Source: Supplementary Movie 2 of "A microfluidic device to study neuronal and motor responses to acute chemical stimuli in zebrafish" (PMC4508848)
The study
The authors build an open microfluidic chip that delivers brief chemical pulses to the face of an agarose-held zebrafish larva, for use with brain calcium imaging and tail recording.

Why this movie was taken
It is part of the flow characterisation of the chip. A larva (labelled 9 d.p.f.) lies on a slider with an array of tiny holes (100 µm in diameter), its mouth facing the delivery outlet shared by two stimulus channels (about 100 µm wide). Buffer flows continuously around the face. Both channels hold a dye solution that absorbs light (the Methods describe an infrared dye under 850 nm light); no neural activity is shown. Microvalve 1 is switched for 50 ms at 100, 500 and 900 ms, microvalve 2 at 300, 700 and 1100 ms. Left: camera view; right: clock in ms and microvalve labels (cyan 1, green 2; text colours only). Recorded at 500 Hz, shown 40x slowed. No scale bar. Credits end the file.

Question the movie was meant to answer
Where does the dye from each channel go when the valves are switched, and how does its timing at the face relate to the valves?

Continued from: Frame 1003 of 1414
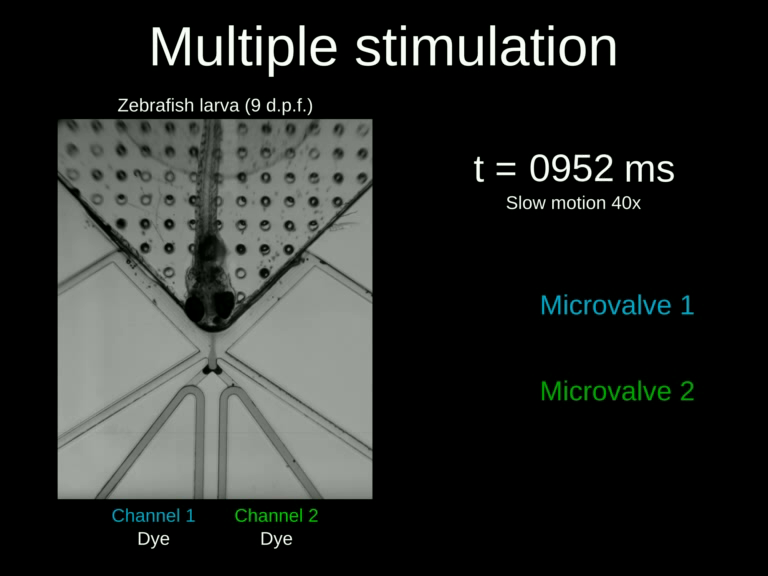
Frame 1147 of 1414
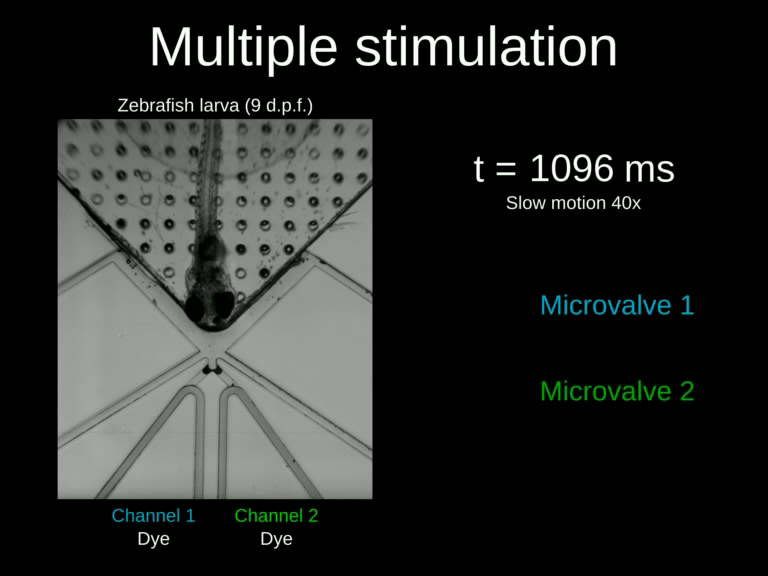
The larva's mouth region is back in nearly clean water for the fifth time. Channel 1's dye at the snout falls to half by about 963 ms, some 12 ms after the switch-back, and is weak by 976 ms. The strong exposure lasted about 29 ms, between channel 1's first (21 ms) and second (35 ms). Channel 1's onset is steady, so its dose varies mainly through the time it takes to shut off, while channel 2's two exposures were closer together at 22 and 25 ms.

The receptors start each pulse from a similar but not identical baseline, since the dye's path to the snout stays faintly darker, by about a tenth of a pulse. With real odours, neural readout may be less separate than the water: calcium indicators often take hundreds of milliseconds to decay, so signals from pulses 200 ms apart would probably overlap.

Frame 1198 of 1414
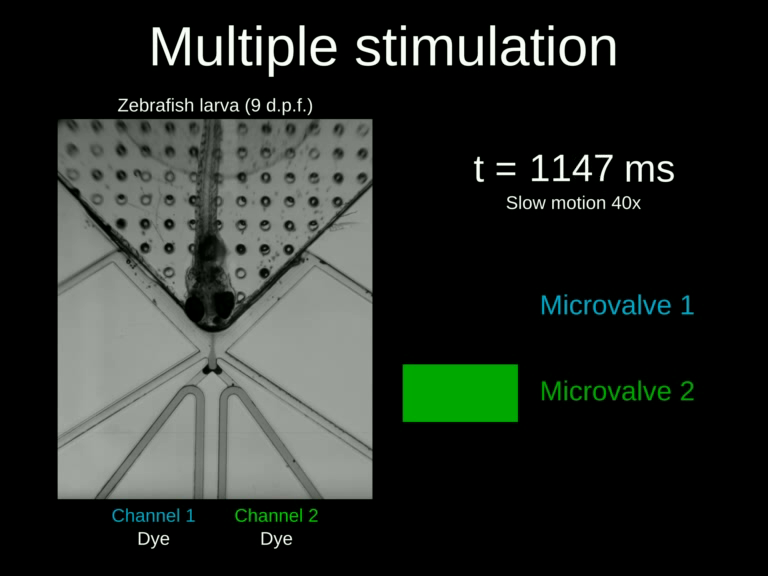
The larva's mouth region receives its sixth and last scheduled pulse, channel 2's third. Microvalve 2 is on by about 1099 ms, and the water in front of the snout is still clear at 1123 ms. Dye is just leaving the outlet at 1129 ms and reaches the snout by about 1135 ms, darker still by 1147 ms. This arrival, about 34 ms after the command, is as early as channel 1's, so it weakens the earlier hint that channel 2's path is slower.

Although the channels join from opposite sides, channel 2's stream still runs along the midline, as channel 1's does, and its film spreads about equally to both sides of the snout. Buffer on both flanks probably centres it, so switching chemicals should not favour one side of the face, although exposure of the paired olfactory pits is not resolved.

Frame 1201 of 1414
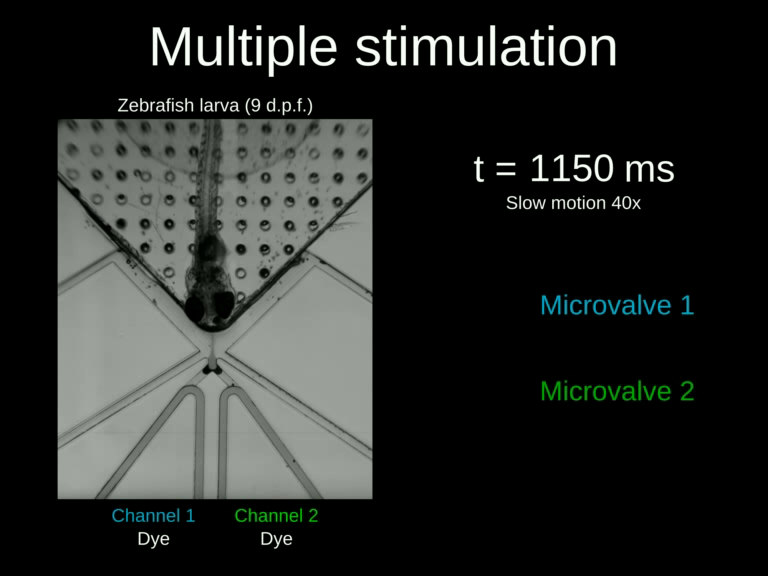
The larva's mouth region is still in the sixth pulse just after microvalve 2 switches back, but the pulse is already fading. The valve marker is on at 1147 ms and off at 1150 ms, and over this step the stream in the gap and the dye at the snout both lose about a fifth to a quarter of their depth, while the outlet stays full. All six switch-offs, three from each channel, have now come with dye at the face. A neuron that responds to stimulus removal should therefore be timed from dye clearance at the snout, since the valve command comes slightly too early.

Dye has been strong at the snout since about 1134 ms, so the mouth receptors have had about 16 ms of exposure, and less than a further 10–15 ms probably remains. No further switch is scheduled, so no new pulse will overlap a slow response to this one.

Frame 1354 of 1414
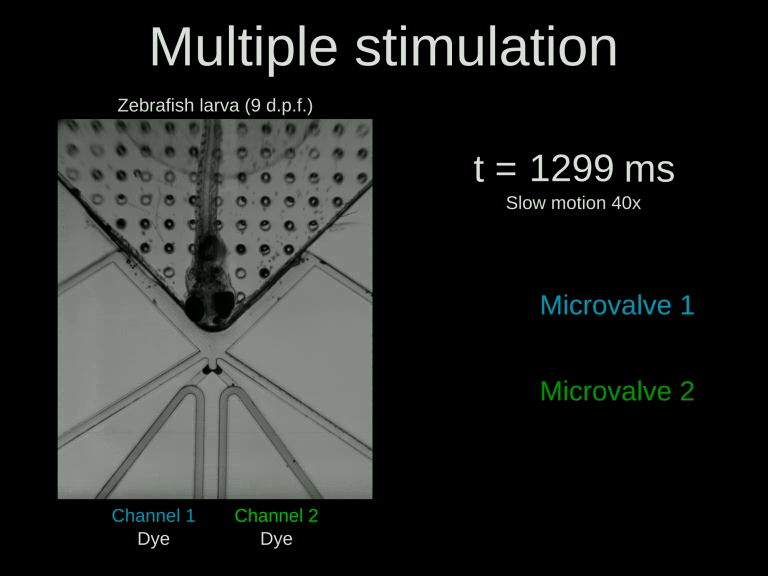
The larva's mouth region is back in nearly clean water after the sixth and last pulse. Channel 2's dye at the snout falls to half by about 1157 ms and is gone, or too faint to tell, at 1177 ms, giving a strong exposure of about 23 ms; a faint trace on the dye's path remains through 1299 ms. The slight darkening at the end dims the whole picture, so it is a fade-out and does not mean that dye is returning.

Across the movie, each channel delivered three midline pulses that began about 33–38 ms after the valve command but ended only about 7–18 ms after switch-back. The mouth was therefore strongly exposed for 21–35 ms per 50 ms command. After touching the snout, each pulse ran back along both edges of the slider tip and out by the side channels, while part of it was drawn into the idle channel's drain. With real chemicals, receptor activity should be timed from arrival and clearance at the face.

The larva's picture never changed, so movement and neural activity remain untested here, and dye clearance cannot show how long a real odour would stay bound to its receptors.

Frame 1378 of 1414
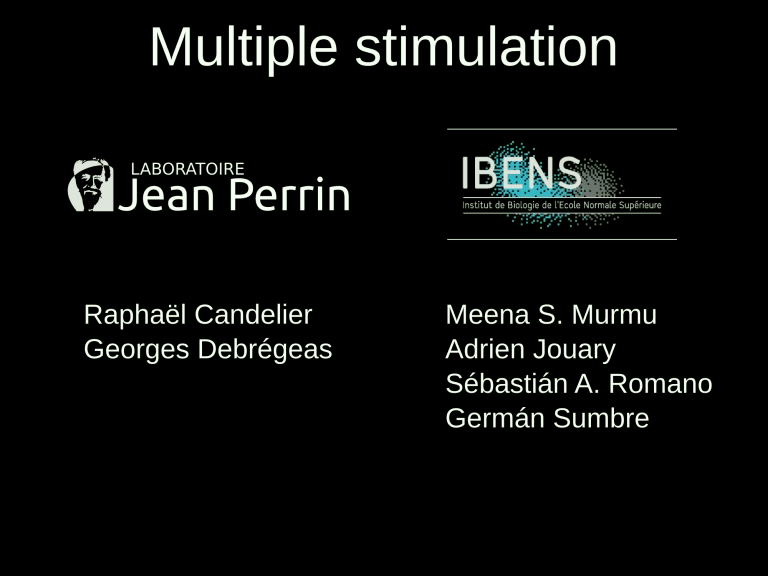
The larva shows no new event here: the clock stays at 1299 ms while its last image fades, and credits then replace it. Its face was in nearly clean water when recording stopped, about 120 ms after the sixth pulse had largely cleared.

That ending limits what can be said about the animal. In other work, startle-type escapes of head-restrained larvae begin about 5–15 ms after a tap (PMC8272403), but the frozen picture of the body here could not have shown one. Slower reactions to taste, smell or irritation can take about half a second, and could begin after the record ends. With an apparently inert tracer and no neural signal, the movie supports repeatable delivery and washout at the mouth, but it cannot tell us whether the larva sensed any pulse.

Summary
A 9-day-old larva senses chemicals through receptors that sample the water at its face, so the timing of water exchange there sets its stimulus. Six 50 ms valve switches, alternating between two channels, each sent a thin midline stream of dye, about 40 µm wide, to the snout.

Dye arrived 33–36 ms after channel 1's commands and 34–38 ms after channel 2's, but fell to half only 7–18 ms after switch-back. The mouth was therefore strongly exposed for about 21–35 ms, roughly half the command. The lag at the start is mostly travel through dead space, since the loops respond within a few milliseconds. The end is faster because the stream is cut at the outlet, which still holds dye as the gap clears. From the snout, dye slid back along both edges of the slider tip and left by the side channels. Buffer on both sides probably narrows and washes away each stream. The water beside the stream stayed clear, with at most a faint trace on the dye's path.

The larva's head and trunk do not change at all from about 10 ms to the end, so this part is probably a held image and says nothing about behaviour. We cannot tell whether the animal sensed any pulse.

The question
The movie answers both parts well. Dye from both channels leaves the shared outlet and reaches the same midline part of the snout (frames 202, 400, 598, 799, 1000, 1198), then spreads about equally to both flanks and into the two side channels. Part of each pulse is drawn into the idle channel's branch and drain instead. At switch-back dye is still at the face (frames 202, 403, 601, 802, 1003, 1201), and near-clean water is back in frames 349, 547, 748, 949, 1147 and 1354. The face thus gets a delayed pulse that is clearly shorter than the command. Dye in the olfactory pits and its concentration at the skin are not resolved.

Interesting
First, the stream meets the mouth at full strength, while the flanks get a film about a quarter as dark and several milliseconds later. Taste and trigeminal endings at the mouth may therefore receive a stronger, earlier stimulus than the paired olfactory pits. The path is clear; unequal exposure of receptors is a guess. Fluorescent dye imaged at high magnification around the pits and mouth would test it.

Second, onset was steadier than duration. Channel 1's exposures were about 21, 35 and 29 ms and channel 2's 22, 25 and 23 ms, so a larger response to one pulse could reflect a longer dose. A difference in arrival between the channels is not established, since the sixth pulse came as early as channel 1's. Measuring absorbance at the snout in every original 500 Hz frame, over many pulses and with the valves swapped, would test both.

Third, the idle channel takes in some of the other's dye, so its drain will contain both chemicals. I am confident of the uptake, but whether any returns to the face at the next pulse is unknown. Filling only one channel with dye and pulsing the other would test it.

